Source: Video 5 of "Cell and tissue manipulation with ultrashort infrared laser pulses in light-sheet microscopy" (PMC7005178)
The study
The authors couple a femtosecond infrared laser to a multiview light-sheet microscope (MuVi-SPIM), so that they can ablate, cauterize or optogenetically activate chosen places in living Drosophila and zebrafish embryos while imaging them in 3D.

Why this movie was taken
It belongs to the tissue cauterization experiment. One Drosophila embryo was cauterized on both lateral sides and filmed around gastrulation. It is a single grey-scale panel, a cross-section through the whole embryo. The supplement gives the marker as GAP43-mCherry, which labels cell membranes. The cauterized sites are the bright spots at the arrowheads in the first frame: right (red), at the interface between the epithelium and the vitelline membrane (the envelope around the embryo); left (green), deeper, in the underlying cytoplasm, about 20 µm from the surface. Dorsal and ventral are not labelled in the frames. The clock (minutes'seconds") runs from 00'00" to 15'45"; what time zero marks is not stated for the movie. Scale bar 50 µm.

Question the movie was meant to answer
How do the cells at each cauterized site, and the tissue in the rest of the cross-section, behave over time, and does the depth of cauterization matter?

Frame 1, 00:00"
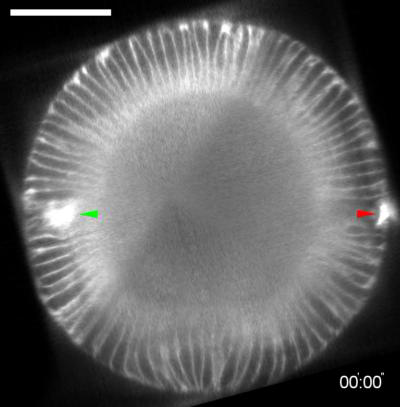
The embryo is at the blastoderm stage: a single layer of tall columnar cells surrounds the central yolk, with apical ends facing the vitelline membrane. GAP43-mCherry outlines their lateral membranes as radial lines, which fade basally into haze, so I can't tell whether the cells have fully closed off from the yolk. No furrow has formed anywhere around the ring, but the cells are not all alike. Midway between the two burns, on one side, some apices are crowded closer than elsewhere and the membranes flanking them tilt toward that arc. This is probably the ventral side with apical constriction already starting, although nothing has moved inward yet.

In normal gastrulation, known from other work, ventral cells constrict their apices through actomyosin contraction and fold inward, while lateral cells shift ventrally as a cohort and dorsal cells stretch (PMC4846315). The epithelium must therefore slide beneath its envelope. Cauterization tests what happens when that movement is locally obstructed: a superficial burn may weld cells to the vitelline membrane, whereas a deep burn may damage them without anchoring them.

Both lesions are already present. The superficial one sits at the cell apices against the envelope, and the membranes beneath it are poorly resolved. The deep one occupies the basal part of several cells, whose apical outlines above it look short and irregular. The intense signal is probably heat-damaged, autofluorescent material rather than extra membrane. On the flanks away from the burns the epithelium remains orderly, so damage appears local. Whether either site is anchored can only be judged once the tissue moves.

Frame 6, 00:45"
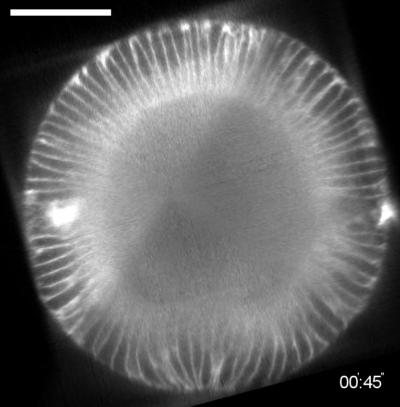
The ventral cells are continuing to constrict, very slowly: in 45 seconds no furrow appears, but the crowded membranes on that arc keep their inward-fanning arrangement, and cells on both sides of it shift toward it, mostly by less than a micrometre. Because the two sides move in opposite directions, both toward the narrowed apices, this fits early pull by the constricting cells better than sliding of the whole section. It is still near the limit of what one interval can show. The flanks and the opposite, presumably dorsal, side are essentially still, and the layer stays continuous and about as thick.

The superficial burn stays against the vitelline envelope. The deep burn seems a micrometre or so further in, but the whole cross-section has drifted by about half a micrometre the same way, so I see no migration of damaged material. Neither lesion has visibly spread, and the cells flanking them keep their outlines. With so little movement around them, the fixed position of the superficial burn does not yet show that it is anchored.

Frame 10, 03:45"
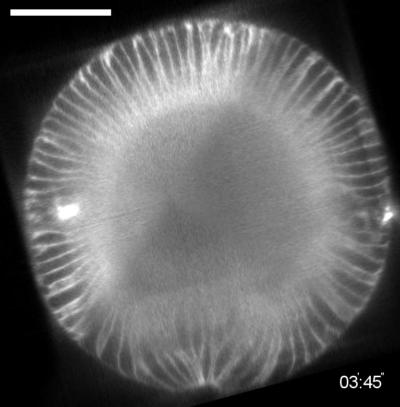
The embryo has begun gastrulating. Midway between the two burned flanks, a group of cells has narrowed its apices until their lateral membranes fan inward from a patch only about 5 µm wide, and a shallow notch has opened under the vitelline envelope. This is the ventral furrow starting, so that side is ventral. In other work, pulsed apical actomyosin shrinks these apices while cell volume stays nearly constant, so cells lengthen and become wedge-shaped (PMC7054018). Here the inner edge of the ventral layer reaches further toward the yolk, and cells beside the notch have leaned and slid 2–4 µm toward it from both sides.

The flanks and dorsal side have hardly shifted, so the ventral cells have so far drawn in mostly local tissue. The superficial burn stays at the envelope. The bright cores of both burns have shrunk, the deep one to about half its area and the superficial one by more, so the loss probably reflects fading of the heat-damaged material rather than something special to the deep site. The deep core lies perhaps a micrometre or two further inward, partly because its outer edge faded. Anchorage remains untested.

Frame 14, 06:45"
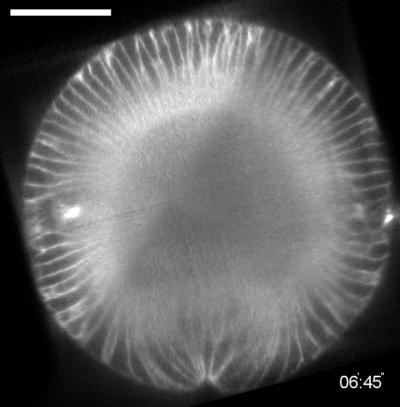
The ventral cells are turning apical constriction into early folding. Their membranes still converge on a narrow patch, but it has pulled a few micrometres further from the envelope, and the neighbouring cells now curve around a small cleft. This is still a shallow indentation; the mesoderm has not gone inside.

The pull is now reaching beyond the constricting cells on both sides. On the deep-burn side, ventrolateral cells have slid roughly 4–6 µm toward the furrow and lean into it, while cells nearer the burn have moved only a micrometre or so. On the superficial-burn side, ventrolateral cells have slid about 2–3 µm, and cells near the burn hardly at all. Such gradients suggest that tension is transmitted through cell junctions and mostly absorbed by stretching ventrolateral tissue before it reaches either flank.

The superficial burn stays at the envelope, shifting by about a micrometre at most. The deep burn's core keeps shrinking and drifts slightly inward, probably with the yolk-side cytoplasm, while the cells above it remain disorganised. The unequal ventrolateral sliding could be an early sign of asymmetry, but with both flanks themselves nearly still, depth-dependent anchorage cannot yet be distinguished.

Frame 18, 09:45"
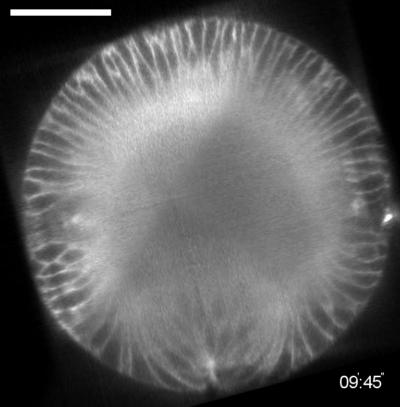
The ventral cells are now internalising: the point where their apices converge has sunk about 8 µm further from the envelope. It tops a narrow cleft, with long mesodermal cells fanning around it and shoulders of neighbouring cells curving inward.

The pull has reached the deep-burn flank. Ventrolateral cells there have moved 8 µm or more toward the furrow, the cells just ventral to the burn about 7 µm, and the burn itself about 4 µm. On the other side, ventrolateral cells have moved 3–5 µm, but the superficial burn and the cells just dorsal to it have stayed put, within about a micrometre. This is the first sign that the superficial site is anchored while the deep one is not.

Flank cells ventral to the deep burn show short, closed outlines stacked two deep instead of full columns. They are probably tilting out of the section, since similar closed outlines appear among dorsal cells; nothing shows they are dividing. The deep burn dims sharply in the last 45 seconds, continuing its earlier fading, and the patch above it has lost its membrane outlines. In the companion surface view of this embryo (Supplementary Movie 4), tissue at the deep burn shifts only about 1 µm along the body axis over this interval and the bright material fades along the whole lesion, so fading or a change in depth explains the loss better than a different stretch of embryo entering this plane.

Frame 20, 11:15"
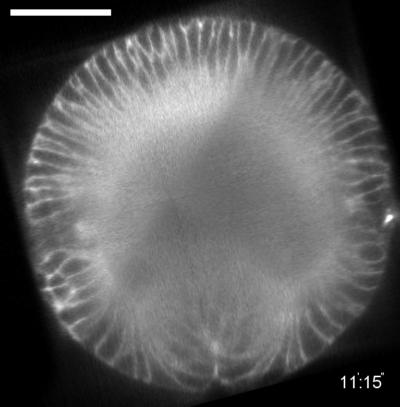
The ventral cells are internalising faster, and the deep-burn flank now slides with them as a nearly continuous sheet. The point where the mesodermal apices converge has sunk another 8 µm or so in half the time, and the neighbouring shoulders have drawn toward the midline, leaving a thin membrane seam between it and the surface.

The deep burn has moved about 4 µm ventrally and 2–3 µm inward. The flank cells just dorsal to it shift ventrally by a comparable amount, so the damaged patch still lets tissue pass along the envelope and probably transmits force; cells ventral to it move 6–7 µm. Those cells stay crowded and stacked, as tilting or compression would produce.

The superficial burn has again hardly moved, and neither have the cells just dorsal to it. Ventral to it, movement rises with distance, from less than a micrometre near the burn to 3–4 µm in ventrolateral cells, so the tissue between the held site and the furrow is being stretched rather than carried along. This strengthens the case for anchorage. Dorsal cells are also starting to be drawn over toward the free flank. The furrow has drifted about 2 µm toward the anchored side, probably because the free flank feeds in more tissue, though some tilt of the plane could contribute.

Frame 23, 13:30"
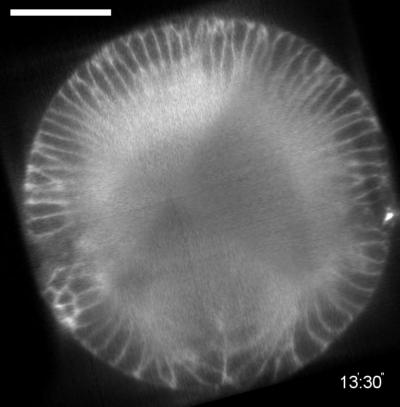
The mesoderm is now internalised well beneath the surface, and the ectodermal flanks are closing over it. The seam above the converged apices has lengthened from about 16 to nearly 30 µm, mostly in the first 90 seconds, and its outer end is almost flush with the neighbouring cells. The fan of mesodermal cells has blurred, as expected of deeper, more scattering tissue.

The deep-burn flank keeps feeding this closure: the faint burn, the columns just dorsal to it and the crowded cells ventral to it have all moved about 8–9 µm ventrally at a steady pace, while ectoderm nearer the midline has moved 12–13 µm. The damaged patch therefore travels with the sheet.

The superficial burn has not moved, nor have the cells just dorsal to it. That matters, because burned debris stuck to the envelope could stay put alone; halted neighbours imply that the epithelium itself is held. Ventrolateral cells on that side still slip 3–5 µm toward the furrow, and some have become visibly wider, so the held flank supplies the closure by stretching. The midline has shifted another 4 µm toward that side. This fits unequal supply from the two flanks, and other work on unilateral cauterization found the same displacement toward the fixed side without a block to internalisation (PMC4846315). Plane tilt remains a possible contributor. Dorsal cells continue to be drawn toward the free flank.

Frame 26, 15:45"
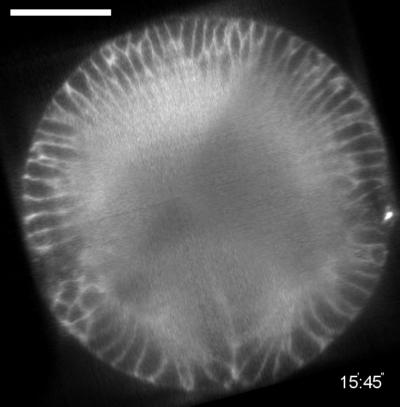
The mesoderm is now mostly inside, yet the two flanks still behave differently. The free flank keeps sliding ventrally at an almost unchanged pace: the faint deep burn and the columns dorsal to it advance about 7 µm, the stacked cells ventral to it about 8 µm, and ventral ectoderm nearer the midline 8–10 µm. The superficial burn stays at the envelope, nearby epithelium barely shifts, and even the stretched ventrolateral cells on that side have stopped. The midline has been carried another 4–5 µm toward that side, and its seam now slants, with the outer end displaced further than the inner. A held flank probably makes closure draw unequally on the two sides. Simple rotation inside the envelope fits poorly, since the anchored flank does not move dorsally; instead, dorsal cells have been drawn several micrometres toward the free flank, as a softer dorsal sheet stretched between a fixed and a moving side would be.

Cells ventral to the deep burn now show larger, rounder outlines, and their bright apical membranes have faded, so crowding may be easing, or different cells are entering the plane. Stacked outlines are again conspicuous dorsally, so they are not peculiar to the burned flank.

Together, the frames support depth-dependent anchorage: superficial cauterization fixes tissue, whereas the deep site travels. With one lesion of each kind, they cannot establish the mechanism of attachment.

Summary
At 00:00" the embryo is a blastoderm: GAP43-mCherry outlines one layer of columnar cells around the yolk, with no furrow, although ventral apices are already crowding together. By 03:45" ventral cells have narrowed their apices to a patch about 5 µm wide beneath a shallow notch; other work attributes this to pulsed actomyosin contraction (PMC7054018). At 06:45" the indentation is still shallow, but ventrolateral cells on both sides slide toward it, as expected if junctions transmit the pull. By 09:45" the mesoderm is sinking beneath a narrow cleft and the pull has reached the deep-burn flank. From 09:45" to 12:45" internalisation speeds up and ectoderm closes over a lengthening seam. By 15:45" the mesoderm is mostly inside, and the free flank is still sliding. Over the movie the deep-burn region travels roughly 20–25 µm ventrally, while the superficial burn stays at the envelope and nearby cells barely shift. Ventrolateral cells further from the held burn do move 10–20 µm, so the held flank stretches, then stops after 13:30". Dorsal tissue is drawn toward the free flank, and the ventral midline ends displaced toward the held one.

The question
The movie largely answers it for this embryo: the two sites behave differently in the way depth would predict. The superficial burn and the epithelium around it stay in place, and tissue ventral to it can only stretch toward the furrow, whereas the deep burn and its neighbours move as a sheet. The difference is first clear at 09:45", strengthens at 11:15" and persists at 13:30" and 15:45"; frames before 06:45" cannot test it. The ventral furrow still forms and internalises, but off-centre. Earlier work with this method agrees: cauterizing at the envelope gives a fixed obstacle, focusing 2–5 µm below the surface gives one that resists and then detaches, and holding one flank displaces the midline toward it (PMC4846315). In the companion surface view (Supplementary Movie 4) the superficial line also stays fixed while the deep line moves ventrally. Each depth was tried once, on opposite flanks, without an uncauterized control here, so depth is not separated from side or damage dose. Welding to the vitelline membrane remains an inference.

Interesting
First, the seam drifts about 15 µm toward the held flank between 03:45" and 15:45", and slants late, while dorsal cells shift several micrometres the other way, toward the free flank. Unequal tissue supply across a ring pinned at one place could explain both. I am confident of the seam drift, less of the cause. Other work notes that furrows in unmanipulated embryos can also end off-centre (PMC4846315). Swapping the lesions, with 3D tracking to exclude plane tilt, would test it.

Second, cells ventral to the deep burn become short, stacked and then rounder (09:45" to 15:45"). Similar outlines appear dorsally, and the companion view shows no obvious dividing cells beside the burn, which favours tilting columns over mitosis, though compression or injury remain possible. Segmenting whole cells in 3D, with a histone marker, in burned and unburned embryos would separate these.

Third, a faint bright body basal to the superficial burn shifts roughly 4–5 µm inward and a similar distance dorsally while the burn stays fixed (03:45" to 11:15"). Apices may be held while basal cytoplasm still flows. Confidence in that cause is low, since different material may enter the section. Tracking injected beads together with membranes in 3D would test this.

